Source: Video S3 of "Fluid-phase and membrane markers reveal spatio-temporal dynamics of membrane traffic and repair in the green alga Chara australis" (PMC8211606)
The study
The authors use fluorescent dyes and inhibitors in living internodal cells of the alga Chara australis to study how external fluid and plasma membrane are internalised and where they go. In untreated cells of this type the inner, motile cytoplasm (endoplasm) streams at up to about 100 µm per second.

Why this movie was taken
It is part of the inhibitor tests. One internodal cell was treated with 100 µM cytochalasin D, a drug that interferes with actin filaments, for 30 min, then pulse-stained for 10 min with 2 mM AF488HA. Green is AF488HA (Alexa 488 hydrazide), a fluid-phase marker that can pass the cell wall but not the plasma membrane. Single-channel, single-panel confocal recording; 34 frames, about 0.65 s apart according to the printed clock (0 to 21.368 s). Scale bar 25 µm. The paper does not say what the bright area at the upper left is.

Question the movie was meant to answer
With actin disrupted, is the fluid-phase dye found inside the cell, in what form, and does the labelled material move, and how?

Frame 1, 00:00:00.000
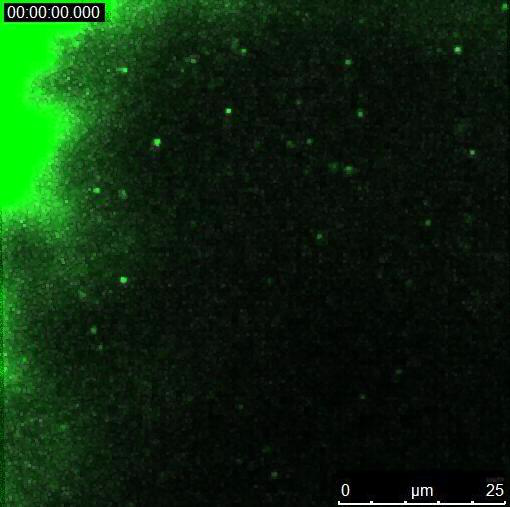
A Chara internodal cell is a giant cylinder: a wall and plasma membrane enclose a stationary cortex with fixed chloroplast files, then streaming endoplasm around a large vacuole. In untreated cells, myosin on endoplasmic organelles walks along actin bundles beneath the chloroplasts and drags the cytoplasm along at up to about 100 µm per second. AF488HA cannot cross the plasma membrane, so it should enter an intact cell only in fluid enclosed by budding membrane. Cytochalasin D interferes with actin, so the movie probes whether such uptake persists and what can still move its products.

After 30 minutes of drug and a 10-minute pulse, the dye is concentrated in roughly twenty discrete puncta, about a micrometre or less across, scattered singly over a dark background. This suggests that it is packaged in small compartments, probably endosomes, rather than leaking through the cytosol. Their uneven brightness could reflect different dye loads or depths. One frame cannot exclude dye trapped in the wall or at the cell surface; movement through the cell would argue against that. The saturated area at one side is unidentified, and its surrounding haze could be out-of-focus dye, so I draw no uptake conclusion from it. Whether streaming has stopped remains to be seen.

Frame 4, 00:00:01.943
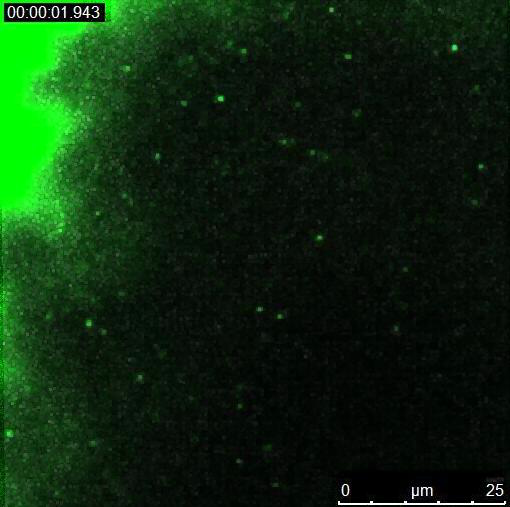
The labelled compartments are wandering, not streaming. Neighbouring puncta take different paths: the bright one nearest the upper middle moves about 2 µm in 1.9 s, with steps that shorten and change direction, while others drift a similar distance the opposite way, and a few barely shift. At normal streaming speed they would move about 65 µm between consecutive frames and cross this field in roughly a second, so for the puncta I can follow, the actin-myosin drive is probably not operating. This fits cytochalasin D, which is known to arrest streaming in Chara within 30 min even at 10–20 µM (PMC12086157). By contrast, in the paper's untreated Video S2 one followed labelled organelle runs about 11 µm in a single direction in 1.6 s.

Uneven, short-range motion of this size is probably Brownian movement in the cytoplasm, perhaps with slow residual flow; such brief tracks cannot exclude occasional microtubule-based transport. Several puncta fade while others appear, most likely by passing through the thin focal plane rather than by new uptake. The mobility argues against dye fixed in the wall for those puncta, although the nearly stationary ones could still be tethered or at the surface.

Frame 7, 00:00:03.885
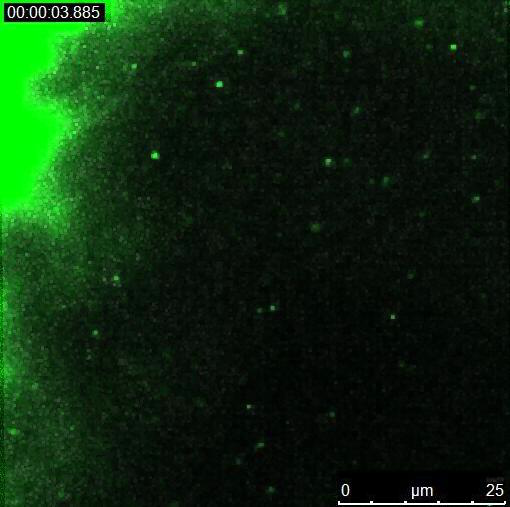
Streaming stays arrested and the labelled compartments keep jostling without making headway. One near the edge of the haze moves about 1 µm in one direction, then reverses by a similar amount, ending within half a micrometre of its start. The bright punctum nearest the upper middle makes uneven steps and partly doubles back, a net shift of about 2 µm. Such reversals favour Brownian motion over a shared residual flow, and steps of about 0.5–1.5 µm per 0.65 s suit small vesicles diffusing in fairly fluid cytoplasm. A punctum below the haze drifts one way for roughly 1.5 µm, so slow directed movement of a few compartments remains possible.

The bright punctum toward the upper far side does not measurably move. It is probably tethered in the cortex, or dye held at the surface or wall, so not every spot need be a free endosome. Two compartments in the lower middle appear to come close and are separate again at the end, giving no sign of fusion.

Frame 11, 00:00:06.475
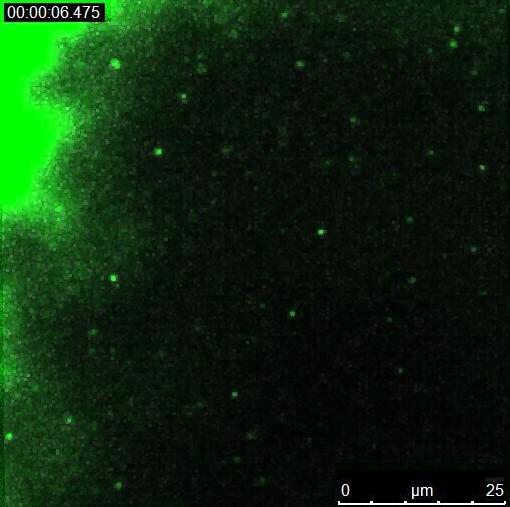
With streaming still arrested, two labelled compartments inside the haze seem to be travelling as a pair. A single punctum there becomes a doublet, its long axis swings round between frames, and by the end it is one larger, brighter spot about 2.8 µm closer to the saturated area. The shared movement and tumbling suggest two endosomes stuck together, perhaps fusing, although overlap in depth would look the same. The drift, about 1 µm per second, is uneven, so it could be diffusion, weak residual flow or microtubule transport.

The pair in the lower middle behaves independently, parting from about 2 to 4.5 µm, so proximity alone does not join compartments. Two puncta bordering the haze stay within about a micrometre, a restraint that suggests crowding or tethering. The spot on the upper far side also holds its place to within half a micrometre, but dims. Others vanish or return, most likely crossing the focal plane. Nothing approaches streaming speed.

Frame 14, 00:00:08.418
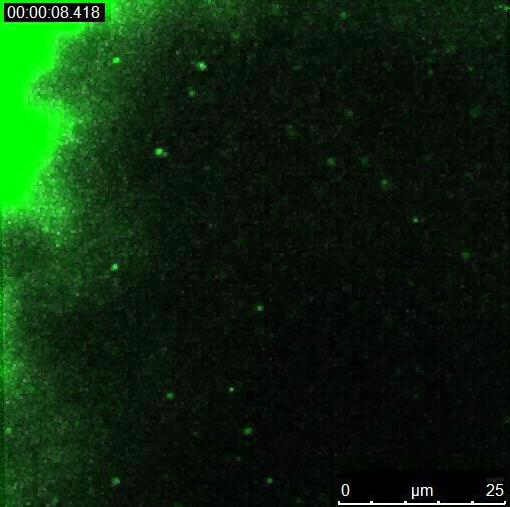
Actin-driven streaming remains absent, and the labelled compartments keep diffusing as separate bodies. The pair inside the haze shows this best: it appears as one compact spot, then as two puncta about 1.6 µm apart, then again as one. This argues against my earlier suggestion of fusion. The endosomes were more likely overlapping or loosely associated, and one has since left focus or slipped behind the other.

Mobility still differs between neighbours. One compartment at the haze edge stays within about half a micrometre, as if tethered, and now has a faint companion. The other haze-edge punctum, which looked restrained before, moves about 1.7 µm, so its confinement was weak or temporary. Another punctum brightens almost in place, probably by rising into focus, though dye gain is not excluded.

The stationary spot on the upper far side does not disappear: it dims and spreads into a faint, wider smudge while holding its place. Bleaching would dim it without broadening it, so it has most likely moved out of the focal plane. A compartment held sideways but free to shift in depth fits this better than dye fixed in the wall.

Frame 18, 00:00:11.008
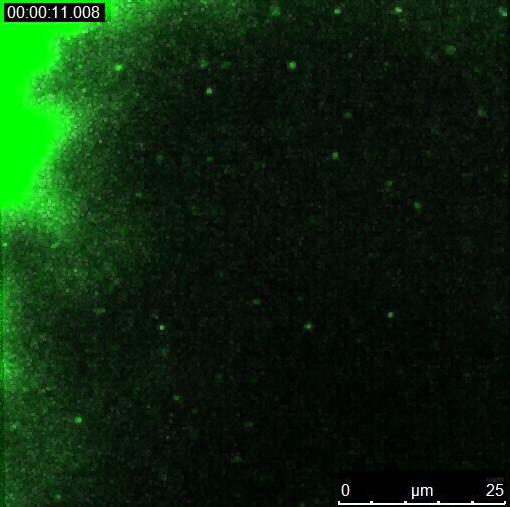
Streaming remains arrested, and the labelled compartments still move independently, with no common direction. Those I can follow through 2.6 s shift only about 1–2 µm overall. The best-tracked one, right of centre, ends roughly 1.2 µm from its start, still compatible with hindered Brownian motion.

At the haze edge, the nearly stationary compartment has its companion beside it, then slightly below. The two next appear about 2 µm apart before both fade and only one faint spot is clear. If these are the same bodies, their contact was brief, with no sign of fusion, and the probable tether does not hold the companion.

Movement in depth probably explains much of the turnover. One compartment in the lower part of the haze brightens almost in place, while one lower-middle punctum dims sharply after shifting only about 1 µm. Such quick, local changes suit focal-plane crossing better than uptake, although dye gain or bleaching cannot be excluded. The dye remains punctate, with no visible spread through the cytosol.

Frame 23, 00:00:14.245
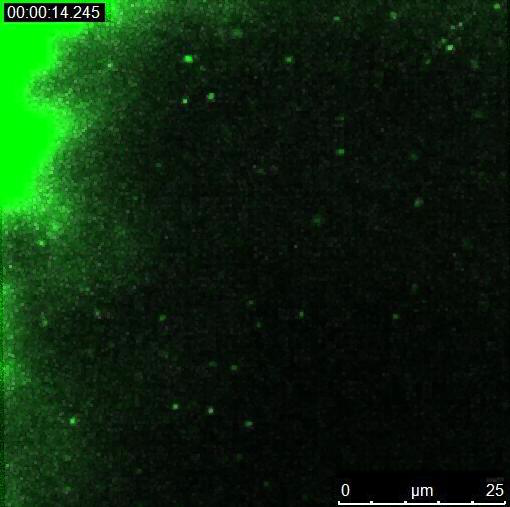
Streaming stays arrested, and the labelled compartments keep up a slow random walk, sideways and probably in depth. The one right of centre ends only about 1 µm from its start after 3.2 s, dimming and then recovering on the way; a right-hand neighbour ends within about 0.7 µm, and one in the lower haze disappears and returns to nearly the same place. Such short net shifts need no cage. The followed compartments take steps of about 0.7 µm (root mean square) per 0.65 s, and undirected steps of that size, part of them measuring error, should leave them roughly 1 µm from the start over this time. Crowding or tethers could still restrain some.

The spot on the upper far side, which had become a faint smudge, snaps back to a bright point at 12.3 s and then holds its position to within about half a micrometre. Its return to focus in the same place rules out bleaching as the reason for its fading and makes it the best candidate for a tethered compartment.

Others move farther: one leaves the haze edge, shifting about 2 µm in 1.9 s with a pause before fading, too brief and uneven to show microtubule transport. Near the upper haze, a compartment becomes bright within about a second, and two more sharpen beneath it. Focusing explains this better than sudden uptake, though clustering by chance or dye gain remains possible.

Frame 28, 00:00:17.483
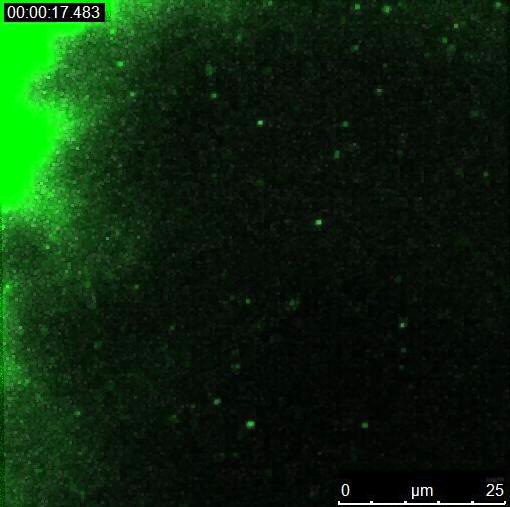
Streaming stays arrested, and most of the labelled compartments I can follow end close to where they began. The central one keeps within about 0.9 µm over 3.2 s, stepping back and forth while it dims and recovers. The bright lower-middle one barely shifts overall, and the right-of-centre one ends about 0.7 µm from its start. Their steps do not add up to travel, as expected of a random walk: the typical net shift is about 0.7 µm, only a little below the 1 µm that free diffusion at their step size would give. Caging by organelles or tethers may therefore slow some of them, but this interval does not demonstrate it. The sample is also biased, because fast movers leave focus and drop out.

The trio by the upper haze breaks up: one member stays put, one vanishes, and the brightest dims and can no longer be matched with confidence. That supports chance proximity over a lasting cluster. The lower-haze compartment instead creeps about 1.4 µm, too slowly to mean streaming; weak flow, diffusion or microtubules could do this.

The upper far-side spot holds its place, then dims and blurs again at the end, consistent with a tether that allows movement in depth. A second compartment beside it keeps its own position, so the two can be told apart.

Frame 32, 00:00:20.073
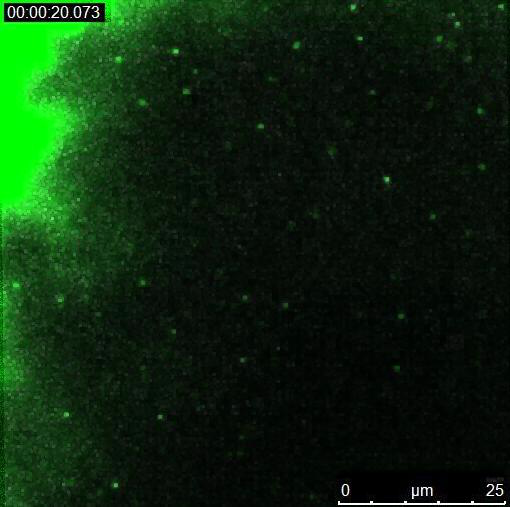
Streaming stays arrested, and the labelled compartments give their clearest evidence yet of moving in depth. The bright lower-middle one blurs almost in place, sharpens 0.65 s later, then disappears; right of centre, another turns from a diffuse smudge into a bright point while shifting less than about 1 µm. Blurring and resharpening fit vesicles crossing the focal plane better than bleaching or sudden dye uptake. The lower-haze compartment similarly brightens abruptly, holds within about 0.7 µm, then steps about 1.4 µm and dims, a hold-and-step sequence that undirected diffusion can produce without any tether.

One compartment in the lower right goes farther, about 3 µm in 1.9 s, with uneven steps mainly in one direction before it is lost. Diffusion of a smaller or freer vesicle could produce this; weak flow or microtubule transport cannot be excluded from one short track. The upper-middle compartment, by contrast, ends about 0.6 µm from its start.

The dye remains in discrete puncta, with no visible spread through the cytosol, as expected if membranes still enclose it.

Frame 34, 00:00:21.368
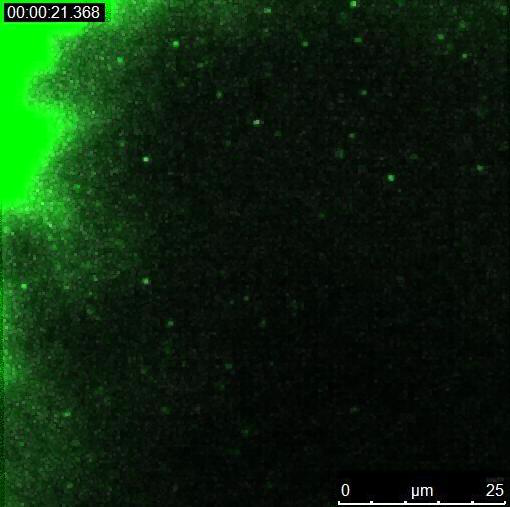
Streaming stays arrested to the end, and the labelled compartments still jostle locally. The one right of centre and its lower-haze counterpart end within about 0.7 µm of their starts over 1.3 s, and one lower in the haze ends within 0.2 µm while dimming, too brief a hold to prove a tether. The upper-middle compartment ends about 0.8 µm away after a step out and a larger step back. The central one dims, then recovers within about a micrometre, and a bright one appears beside the haze within 0.65 s; both fit focal-plane crossing better than sudden uptake.

Over 21 s, then, the dye stays in separate mobile puncta, with about the same number in focus throughout and no visible cytosolic spread, most simply explained as endosomes. Because it was given after 30 minutes of drug, their uptake probably does not need intact actin, although residual filaments could remain. Their movement is mostly undirected diffusion, at roughly 0.1 µm² per second. A slight shared drift of less than 0.1 µm per second, clearer in the first half and not seen in the saturated area, may be weak residual flow; brief microtubule runs remain possible. The upper far-side spot is the clearest exception, staying within about 1.5 µm of its start for the whole recording, probably tethered. The saturated area stays essentially unchanged and unidentified.

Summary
In an untreated Chara internodal cell, myosin on endoplasmic organelles walks along actin bundles and drives streaming at up to about 100 µm per second. AF488HA cannot cross the plasma membrane, so an intact cell should take it up only inside membrane-bound compartments. In this cytochalasin D-treated cell, the dye is already in about twenty puncta at 0 s, most simply endosomes. A similar number stays in focus, and no spread through the cytosol is visible by 21.4 s.

The followed puncta jostle and reverse from 1.9 to 3.9 s instead of streaming. Two stay loosely paired from about 3.9 to 8.4 s, appearing as one spot or two, without evidence of fusion. Many end within about a micrometre of their starts over 3.2 s between 11.0 and 17.5 s, close to what a random walk with their step size gives, while one goes about 3 µm in 1.9 s between 17.5 and 20.1 s. Fading, blurring and resharpening suggest movement in depth. Diffusion at roughly 0.1 µm² per second explains most of this, though followable tracks favour slow, in-focus compartments. A shared drift below 0.1 µm per second may be weak residual flow.

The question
The movie answers this partly. From 0 to 21.368 s, the dye is in discrete puncta, probably endosomes. Their motion, clear by 1.943 s, argues against dye fixed in the wall, but no membrane marker or visible cell boundary proves they are inside; mobile dye aggregates outside remain possible. The labelled material moves by short, uneven wandering without streaming, with reversals by 3.885 s; the 3 µm run before 20.073 s leaves flow or microtubule transport open. In the paper's untreated Video S2, a followed labelled organelle instead runs about 11 µm one way in 1.6 s, although that cell had 5 h of dye. Cytochalasin D is known to arrest streaming in Chara within 30 min (PMC12086157), so loss of the actin-myosin drive is the likely cause. If the puncta are endosomes, uptake persisted despite the drug. An earlier study of characean internodes reports in its title that FM dyes are internalised independently of the cytoskeleton (cited in PMC3871812), which agrees. Without an actin label or a matched count in untreated cells, how much uptake depends on actin is unresolved.

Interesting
1. Neighbouring puncta differ in mobility: some stay within a micrometre, while others shift 2–3 µm in about two seconds, a wider spread than one uniform diffusion rate predicts. They may be tethered and free endosomes, or differ in size or crowding. I am moderately confident of the difference, not its cause. Faster volume imaging, with oryzalin to remove microtubules, would test this.

2. The pair inside the haze tumbled and separated to about 1.6 µm before appearing as one spot again (about 3.9–8.4 s). Endosomes may dock transiently without fusing, but overlap in depth is equally plausible, so confidence is low. Two-colour sequential pulses imaged in 3D would show contact and any content mixing.

3. The spot on the upper far side stayed within about 1.5 µm of its start throughout: it blurred and dimmed by 8.4 s, snapped back into focus at 12.3 s and blurred again at 17.5 s. A tethered compartment probably bobs through focus; the broadening argues against bleaching as the cause. Confidence is moderate. Rapid z-stacks with plasma-membrane and endosomal markers would locate the compartment and its anchor.

